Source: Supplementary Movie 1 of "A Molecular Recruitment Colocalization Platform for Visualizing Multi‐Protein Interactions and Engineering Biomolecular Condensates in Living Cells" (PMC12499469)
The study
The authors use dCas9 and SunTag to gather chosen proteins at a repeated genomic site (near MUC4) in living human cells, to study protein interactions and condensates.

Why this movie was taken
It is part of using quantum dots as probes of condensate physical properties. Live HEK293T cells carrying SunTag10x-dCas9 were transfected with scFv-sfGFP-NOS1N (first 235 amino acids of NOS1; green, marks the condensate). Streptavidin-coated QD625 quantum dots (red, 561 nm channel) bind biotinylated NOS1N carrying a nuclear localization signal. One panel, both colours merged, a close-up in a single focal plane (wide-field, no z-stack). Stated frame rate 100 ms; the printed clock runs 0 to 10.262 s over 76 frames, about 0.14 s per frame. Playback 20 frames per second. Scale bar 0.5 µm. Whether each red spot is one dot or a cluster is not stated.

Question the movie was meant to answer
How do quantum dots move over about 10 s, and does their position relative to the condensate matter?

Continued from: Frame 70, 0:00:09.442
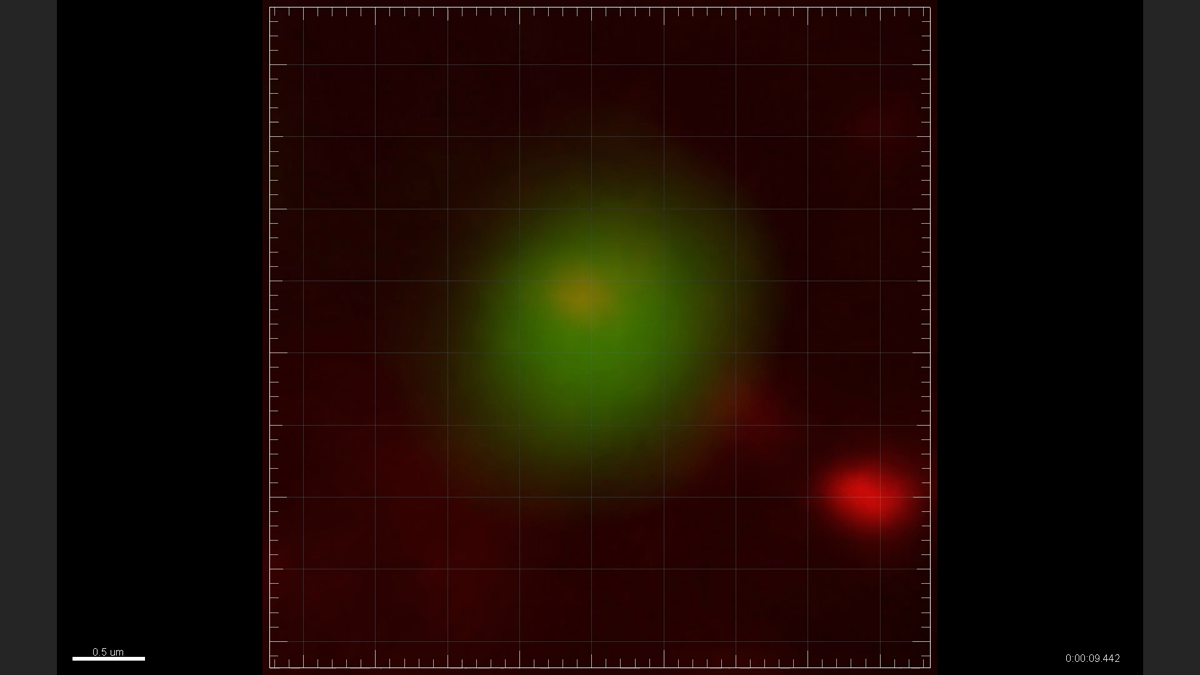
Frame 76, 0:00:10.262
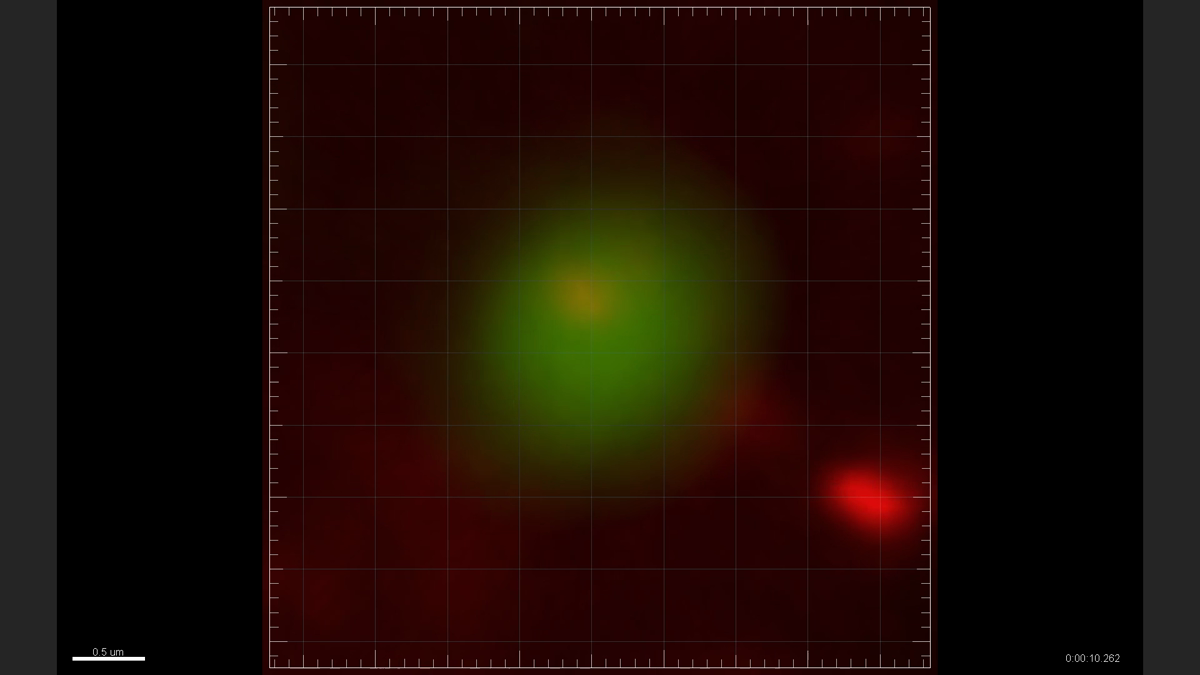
The two brighter quantum-dot signals end the 10.3 s recording still held at the same sites. The overlapping and outer signals each lie only about 15-25 nm from their 9.4 s positions, largely following the NOS1N condensate, which keeps its form at about 80% of its starting fluorescence. The outer aggregate has regained its compact, tilted form after about 1.4 s in the broader one. Its total light stayed level throughout, so a temporary turn or small shift in depth fits better than blinking or loss of a dot.

Over the last 0.7 s the overlapping signal sits about 25 nm farther from the condensate's centre than before. That is near the limit of detection, but it could be a small rearrangement of its cage.

The faint distant signal wavers by roughly 0.1-0.2 µm without travelling steadily. The equally dim companion beside the overlapping signal stays about four times steadier, so dimness alone does not explain this. A loosely caged dot is the likeliest reading.

For the two brighter signals, position relative to the condensate makes no visible difference: both are trapped. NOS1N contacts or meshwork probably hold the inner one if it is embedded. What holds the outer one remains unknown, so these spots alone cannot reveal the condensate's viscosity or whether it is liquid.

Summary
In this HEK293T cell, dCas9 holds SunTag near MUC4 and SunTag recruits scFv-sfGFP-NOS1N. Contacts between NOS1N copies probably enlarge the assembly into the rounded condensate, about 2 µm across. Streptavidin-coated quantum dots carrying biotinylated NOS1N should be able to join those contacts.

The signal overlapping the condensate and the bright one a little over 1 µm outside it stayed at their sites from 0 to 10.3 s. Both jitter by about 25 nm per frame, but the condensate jitters with them, so most of this is shared movement of the cell or stage. Relative to the condensate each dot varies by only about 10 nm along each axis, and their 2.4 µm separation by about 9 nm. From about 8.6 to 10 s the outer signal broadened and became less tilted without losing total light, then recovered. A faint, more distant signal moved much more, by 0.1-0.2 µm, but stayed in one neighbourhood.

The condensate kept its rounded form while NOS1N-sfGFP fluorescence fell steadily by about 20%. The dim rim and the haze on one side faded in proportion, as uniform photobleaching predicts, so the slight contraction of the visible outline is probably not shrinkage.

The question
The movie answers this partly. The two brighter signals are confined for the whole recording, as the 0, 3.968, 7.523 and 10.262 s frames show, with no clear difference in mobility between the one overlapping the condensate and the one outside. The faint distant signal shows that another dot outside can be looser, so being outside the condensate does not by itself set mobility.

This does not show that position is unimportant. There are only a few signals, the overlapping one may lie above or below the condensate, and the outer one may be an aggregate or sit outside the nucleoplasm. Condensate viscosity and liquidity remain unmeasured; that needs many tracks, depth information and freely moving control dots.

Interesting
First, the condensate and the bright outer dot hardly move relative to each other: their relative mean-squared displacement stays near 300 nm² over several seconds. Human chromosome 19 loci diffuse at about 0.003-0.004 µm²/s (PMC10022681), which would give far more. The condensate's bulk may damp its motion, or both may sit in stiff surroundings. Confidence in the stillness is high, in its cause low. Tracking untargeted chromatin in the same nucleus would test it.

Second, the outer signal's total light varies by about 10% and never goes dark in any frame. This supports several dots held together, with moderate confidence, since one dot can stay on for 10 s. Its brief broadening at constant brightness suggests that the aggregate can turn or shift in depth. Longer intensity traces, three-dimensional tracking or correlative electron microscopy would test this.

Third, a faint quantum-dot signal persists at the condensate margin in every frame and appears to brighten by about a quarter. Dots might adsorb at the interface because they are too large or too multivalent to enter the mesh. Confidence is low, since chance overlap in depth or a small focus change would look the same. Three-dimensional imaging of many condensates, with smaller or monovalent probes, would test it.

Fourth, the faint distant signal's mean-squared displacement levels off at roughly 0.01-0.015 µm² within a second, as expected for a dot in a loose cage or on mobile chromatin. An equally dim signal over the condensate is about four times steadier, so noise alone does not explain it. Confidence is moderate, because it lies near the edge of the imaged field and may be out of focus or more than one dot. Brighter probes and a chromatin label would test it.

